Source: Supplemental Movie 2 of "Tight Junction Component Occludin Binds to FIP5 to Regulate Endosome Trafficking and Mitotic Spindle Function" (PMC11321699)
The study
The authors ask what Occludin does in mammary epithelial cells. They use Ocln-null mice and HC11 cells (a mouse mammary epithelial line) in which Ocln was knocked out with CRISPR-Cas9, and follow spindle and chromosomes in living cells.

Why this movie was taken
It belongs to a set of time-lapse recordings of mitosis in control and Ocln-null HC11 cells. This one is taken to be an Ocln-null cell; the genotype is not printed in the frames and is inferred from the text. From the methods, green should be chromosomes (H2B-eGFP knock-in) and red microtubules (SPY650-tubulin live dye); the grey background appears to be transmitted light. Single panel. The printed clock runs from 00:00:00 to 03:02:00, read as h:min:s. Frames repeat in the file (about 27 distinct of 90). No scale bar is given. Words printed at the bottom are the authors' own label; describe what is seen independently of it.

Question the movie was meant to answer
How do the chromosomes and microtubules of this cell behave over time, and how does the cell progress through mitosis?

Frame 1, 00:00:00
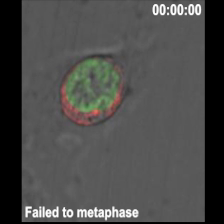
This HC11 mammary epithelial cell, presumably Ocln-null, appears to be in prophase, packing its DNA for division while its nucleus is still closed. H2B-eGFP shows coarse, thread-like chromatin with dark gaps, some of which may be nucleoli, filling a smooth oval. SPY650-tubulin stays outside it in a cytoplasmic rim, so the nuclear envelope is probably still a barrier. The dark oval outline is the thick cell body close around the nucleus; faint edges beyond it suggest the cell is still attached by a thin margin and has not yet fully rounded.

The tubulin signal peaks at one spot against the nuclear edge, in a slight dent of the chromatin. This is probably a centrosome, or a pair not yet separated, nucleating more microtubules as mitosis approaches; a second could lie out of focus.

Normally, centrosomes move apart and build two spindle poles, the envelope breaks down, and microtubules capture kinetochores and align the chromosomes on a metaphase plate. The spindle assembly checkpoint holds back anaphase until the kinetochores are attached. Occludin is best known at tight junctions, but it has also been reported at centrosomes in kidney epithelial cells and neural progenitors, where its loss disturbs spindles and prolongs mitosis in the progenitors (PMC6890460). The recording therefore tests whether a cell thought to lack it can build a bipolar spindle and align its chromosomes; this frame, before spindle assembly, cannot yet show a defect.

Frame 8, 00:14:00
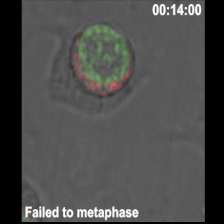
The cell has moved deeper into prophase over these 14 minutes, but its nucleus still appears closed. H2B-eGFP has resolved from a mesh filling the nucleus into separate clumps, many lining its edge, with a few inside and wider DNA-poor spaces between them. Condensin-driven compaction probably explains this: in other mammalian cells, condensing prophase chromosomes often stay against the nuclear envelope until it breaks down. A slightly different optical section could exaggerate the hollow look.

Tubulin remains outside the smooth chromatin boundary, with no sign of microtubules entering. The single bright focus is no longer distinct; tubulin is now concentrated in two neighbouring patches on the same side of the nucleus. These could be separating centrosomes, which kinesin-5 and dynein normally push and pull apart, but uneven cytoplasmic microtubules would look similar. If they are poles, they are still far from opposite each other. Nothing yet shows a mitotic defect.

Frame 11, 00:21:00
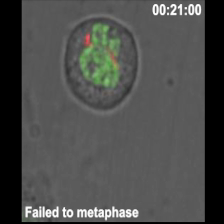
The cell has entered prometaphase: within seven minutes its nuclear envelope has almost certainly broken down. H2B-eGFP no longer fills a smooth oval but forms an irregular mass of thick chromosomes, with lobes projecting at one end, and grainy cytoplasm now surrounds it.

The perinuclear tubulin rim has given way to a compact focus beside the chromosomes and a streak across from it, running along and partly over them. CDK1 activity normally makes long cytoplasmic microtubules unstable while boosting nucleation at centrosomes, which would explain this switch. The two structures are probably young spindle poles or microtubule bundles, but no complete spindle joins them. Most chromosomes lie to one side of the line between them, which is still ordinary this early.

The cell has also rounded up, losing the faint spread margin around it and gaining a smooth, refractile edge.

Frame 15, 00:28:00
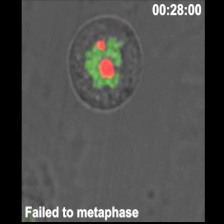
The cell is building spindle in prometaphase, and its microtubules are now drawing the chromosomes together. Tubulin has gone from a small focus and a thin streak to two dense masses, a small one at the chromosome edge and a much larger one among the chromosomes. Nucleation at centrosomes and around chromatin (the Ran-GTP pathway) probably drives this growth, though the flat, saturated signal exaggerates size and hides individual fibres.

H2B-eGFP chromosomes have contracted into a knobbly cluster curving around the larger mass, with stubby arms pointing outward. In other mammalian cells, early prometaphase chromosomes often form such a ring around the young spindle, so this is not yet a defect.

The two masses are closer together than the earlier focus and streak, and both lie on the chromosome cluster rather than flanking it. A spindle tilted toward the viewer would explain this, as would poorly separated or unequal poles; the changed focus prevents a choice. No metaphase plate has formed, which is unremarkable minutes after envelope breakdown.

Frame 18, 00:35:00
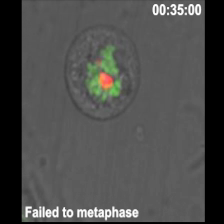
The cell remains in prometaphase, and its chromosomes are now organised mainly around one dominant microtubule mass instead of between two poles. The large tubulin mass persists as a compact wedge, with H2B-eGFP clumps fanned around its far side, their stubby arms pointing outward. This resembles a rosette around a single pole: kinetochore attachments probably hold chromosomes near it while chromokinesins on growing microtubules push the arms away. At the other end, the chromosomes have drawn out into a narrower column that this mass has not gathered in.

The small tubulin mass has faded to a faint spot in a cleft between chromosomes, no farther from the large one than before. It could be a weak pole losing microtubules, but the cell edge has switched from bright to dark, so a focus change could also dim it, and a tilted bipolar spindle remains possible. No plate has formed about 14 minutes after the nucleus was first seen open, which is not yet clearly abnormal.

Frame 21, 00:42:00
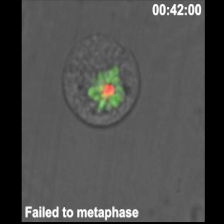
The cell is still in prometaphase, and its one dominant microtubule mass has now gathered in most of the outlying chromosomes. The H2B-eGFP column has shortened toward this mass, which has moved only slightly within the cell, so the chromosomes appear to have come to the pole. Dynein at kinetochores and shortening kinetochore microtubules probably pulled them in. Chromosomes now surround the tubulin almost completely, with arms pointing outward, strengthening the rosette reading; only a short peak remains of the column.

The chromosome cluster was central at 00:28 but now lies about a quarter of a cell radius off centre, grouped around the large mass, which was already off centre. Poorly balanced pulling on astral microtubules could leave a short spindle there, though this is a guess.

The faint second tubulin spot is no longer visible. It may have merged with the large mass, lost its microtubules or left the focal plane. If one pole is all there is, sister kinetochores cannot be pulled in opposite directions, and a plate cannot form. However, a bipolar spindle seen end-on would also show chromosomes ringed around tubulin, so monopolarity is not proven. No plate is visible about 21 minutes after the nucleus was first seen open.

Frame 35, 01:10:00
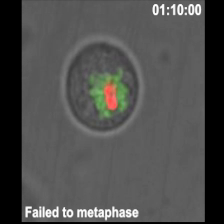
The cell is stalled in prometaphase, and a second part of its microtubule array has come into view. Tubulin stayed compact at the centre of the chromosome rosette to 01:03, apart from a small side focus at 00:56, then within seven minutes appeared as a faintly two-lobed bar nearly twice as long. This weakens my strictly single-pole reading: the lobes may be two poles held close together. Kinesin-5, which slides antiparallel microtubules, could just have begun pushing them apart. However, the cell edge turned bright in the same step, so the focus changed, and the bar is no longer than the pair of masses seen at 00:28. A second pole present all along may simply have returned to the plane.

The bar has not aligned the chromosomes. H2B-eGFP surrounds it along both sides and beyond its ends, leaving the core clear, instead of forming a band across its middle. About 49 minutes after the nucleus was first seen open, this looks like a genuine delay: a control cell in this study's Supplemental Movie 1 began anaphase roughly 20 minutes after its nucleus opened. The chromosomes remain condensed without anaphase, as expected if unattached or poorly attached kinetochores keep the checkpoint active.

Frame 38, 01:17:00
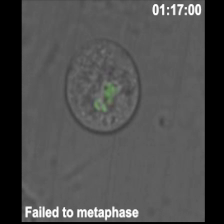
The cell is most likely still arrested in prometaphase, with this optical section now grazing the edge of its chromosome mass. Within seven minutes the tubulin bar has almost vanished and H2B-eGFP has shrunk to one larger clump and two small ones. Histone-bound DNA cannot disappear that fast, and the cytoplasmic granules and cell edge have sharpened at the same time, so a focus shift explains the loss better than spindle collapse. Real microtubule loss cannot be excluded from this frame alone.

The larger clump sits where part of the tubulin bar lay, so chromosomes probably cover the microtubules above or below as well as at their sides. That fits a shell of chromosomes around a short spindle better than an end-on bipolar one, whose pole should extend beyond the chromosomes in depth.

The cell remains round, with no furrow, and the visible chromatin is still clumped, with no sign of a re-forming nucleus. The small clumps may be outlying chromosomes, but a grazing section would also make a continuous mass look broken, so they are not evidence of anaphase.

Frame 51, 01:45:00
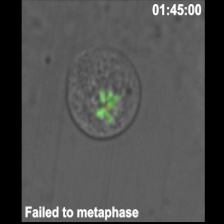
The cell is still held in prometaphase, about 84 minutes after its nucleus was first seen open. H2B-eGFP stayed patchy until the last seven minutes, then reappeared as thick, rod-like arms radiating from a shared centre. Such a rapid return of DNA supports the focus-shift explanation for its earlier loss and argues against real loss of chromosomes, although less chromatin is in view than before the fade.

Tubulin has not recovered in the same way: only a faint spot marks the hub, even though the chromosomes around it are sharp. At 00:42 to 00:49, with a similar cell-edge contrast, the hub was bright. This plane may still miss most of the spindle, but dye bleaching or genuine microtubule loss is now harder to dismiss. The radial arms suggest that chromosomes remain attached around a very short or single-pole spindle, so the earlier two-lobed bar has not led to a visible bipolar spindle. Without opposing pulls, sister kinetochores cannot come under stable tension, and error correction by Aurora B probably keeps creating unattached kinetochores that sustain the checkpoint. The cell remains round, with no plate, anaphase or furrow.

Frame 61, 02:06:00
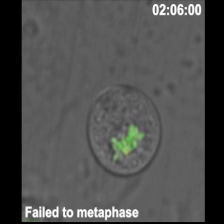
The cell remains arrested in prometaphase, about 105 minutes after its nucleus was first seen open, but its chromosomes now lie mostly to one side of the remaining tubulin focus. After H2B-eGFP briefly thinned to a few clumps, probably through another focus change, it returned as a fan of arms with outlying pieces, then as a thicker, more continuous oblique mass. The tubulin spot sits at this mass's margin instead of its hub, which weakens my picture of a complete shell around the spindle.

A one-sided fan fits a single working pole: kinetochore fibres would hold the chromosomes near it, while chromokinesins push their arms outward. The mass could also be a crude plate beside one pole, but its ragged arms and the lack of visible tubulin opposite argue against true metaphase. Tubulin stays faint, so bleaching, a missed plane and microtubule loss remain possible. The cell is still round, its chromatin condensed, with no anaphase or furrow, consistent with an active checkpoint.

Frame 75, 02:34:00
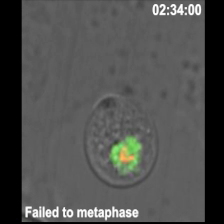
The cell is still arrested in prometaphase about 133 minutes after its nucleus was first seen open, yet it still has a dense array of microtubules. Tubulin was barely detectable for the first 14 minutes, while H2B-eGFP appeared as a thin, bent band. A streak then returned within the chromosomes and brightened over the next seven minutes into a compact L, as the cell edge softened. The focal plane has probably come back to the spindle, although some regrowth is possible. Either way, bleaching or lasting microtubule loss no longer explains the earlier dimness.

Chromosomes surround the tubulin, so my one-sided fan was probably an off-centre slice. But H2B-eGFP now also overlies the array, without the chromosome-free core seen around the tubulin up to 01:10. The chromosomes may have closed in over a short spindle, or a disc of them may be seen nearly face-on. The L's two short arms could be poorly separated poles, a bent short spindle or an extra pole; the image cannot separate these. If the poles are not opposed, sister kinetochores would lack steady opposing pulls, which would keep the checkpoint active.

The cell shows no edge-on plate, anaphase or furrow, and its chromatin remains condensed. A shaded patch persists at the cell surface farthest from the chromosomes; it could be a vacuole, a small bleb or something touching the cell.

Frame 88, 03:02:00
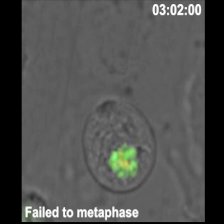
The cell ends the recording still apparently arrested in prometaphase, about 161 minutes after its nucleus was first seen open. In this study's Supplemental Movie 1 a control cell reached anaphase in roughly 20 minutes and a labelled Ocln-null cell in under 30. The microtubules kept an L-shaped array for at least 14 minutes, so the bend is probably real spindle structure. The array then opened into two adjoining oblique patches and dimmed, but the cytoplasm's texture changed too, so focus may explain part of this. Two poles held close together, or an extra one, remain the likeliest readings; no long bipolar spindle emerged.

H2B-eGFP chromosomes stay around and over the tubulin with blunt arms pointing outward, most clearly at 02:48, which supports the rosette reading. They later look more compact and clumped, but show no plate edge-on; a disc seen face-on cannot be excluded. Condensed chromatin and a round, unfurrowed cell imply that CDK1–cyclin B remains active, probably under the spindle checkpoint.

The movie ends before the cell's fate is known: late division, slippage out of mitosis or death. One cell cannot show that losing Occludin caused the arrest, but spindle assembly, rather than mitotic entry or condensation, appears to be where this cell fails.

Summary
In mitosis, condensed chromosomes are captured by microtubules from two poles, and balanced pulling aligns them while the spindle checkpoint delays anaphase. This cell began that programme normally. Chromatin condensed inside a closed nucleus from 00:00 to 00:14 while the cell kept a thin spread margin; by 00:21 the envelope had almost certainly broken down and the cell had rounded.

Spindle assembly then faltered. At 00:28 the cell had two unequal tubulin masses close together; by 00:42 only the large one was visible, and chromosomes had gathered around it, off the cell centre, with their arms outward. Kinetochore pulling and chromokinesin pushing would explain this rosette. A ring like this is normal early in prometaphase (PMC5832872); here it persisted. At 01:10 a two-lobed tubulin bar appeared, perhaps two close poles, but the chromosomes did not align across it.

Focus changes probably caused much of the later fading and return of both signals. From 02:34 to 03:02 condensed chromosomes surrounded and overlay a small tubulin array. The cell had spent about 161 minutes in apparent prometaphase arrest, probably because the checkpoint remained active.

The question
The movie answers partly. The chromosomes condense, cluster and form a rosette, but no convincing metaphase plate appears; the microtubules form a compact, changing array rather than a visible long bipolar spindle. The cell enters mitosis but shows no anaphase or furrow. Frames at 00:28, 01:10, 01:45 and 03:02 show this best, and the authors' label, "Failed to metaphase", agrees. For comparison, in Supplemental Movie 1 a control cell goes from open nucleus to anaphase in roughly 20 minutes with a clear bipolar spindle.

Single-plane views, saturated tubulin and focus shifts leave pole number and spindle tilt unresolved. The oblique mass at 02:06 was ambiguous, and the late chromosome mass could include a disc seen face-on. Checkpoint activity and final fate were not seen. The genotype is inferred, and the labelled Ocln-null cell in Supplemental Movie 1 builds a bipolar spindle and divides its chromosomes in under 30 minutes, so this one cell cannot show that Occludin loss causes arrest.

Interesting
1. The chromosome–tubulin cluster leaves the cell centre between 00:28 and 00:42 and stays about a quarter to more than a third of a cell radius away until 03:02. Unbalanced astral or cortical pulling could displace a short spindle; Occludin binds NuMA, and its loss weakens astral microtubules, in human stem cells (PMC6890460). The offset is clear, the cause a guess. Test: measure it in 3D with cortical NuMA–dynein labelled, then deplete NuMA or dynein's cortical anchor.

2. Two unequal tubulin masses at 00:28 become one visible mass by 00:42. Unequal pole maturation followed by coalescence is possible, but a focus change is equally plausible. Test: image centrin and pericentrin in z-stacks, and compare controls with knockout and Occludin-rescued cells, including some without the tubulin dye, since taxane-based probes can affect microtubules.

3. The tubulin bar at 01:10 is nearly twice as long as the mass at 01:03, yet the chromosomes do not align. It appears in a single step with a focus change and is no longer than the two masses spanned at 00:28, so I cannot tell late pole separation from a second pole returning to view. Test: track kinetochores, centrosomes and Mad1 in 3D, and inhibit kinesin-5 early in the delay, when the array is compact.

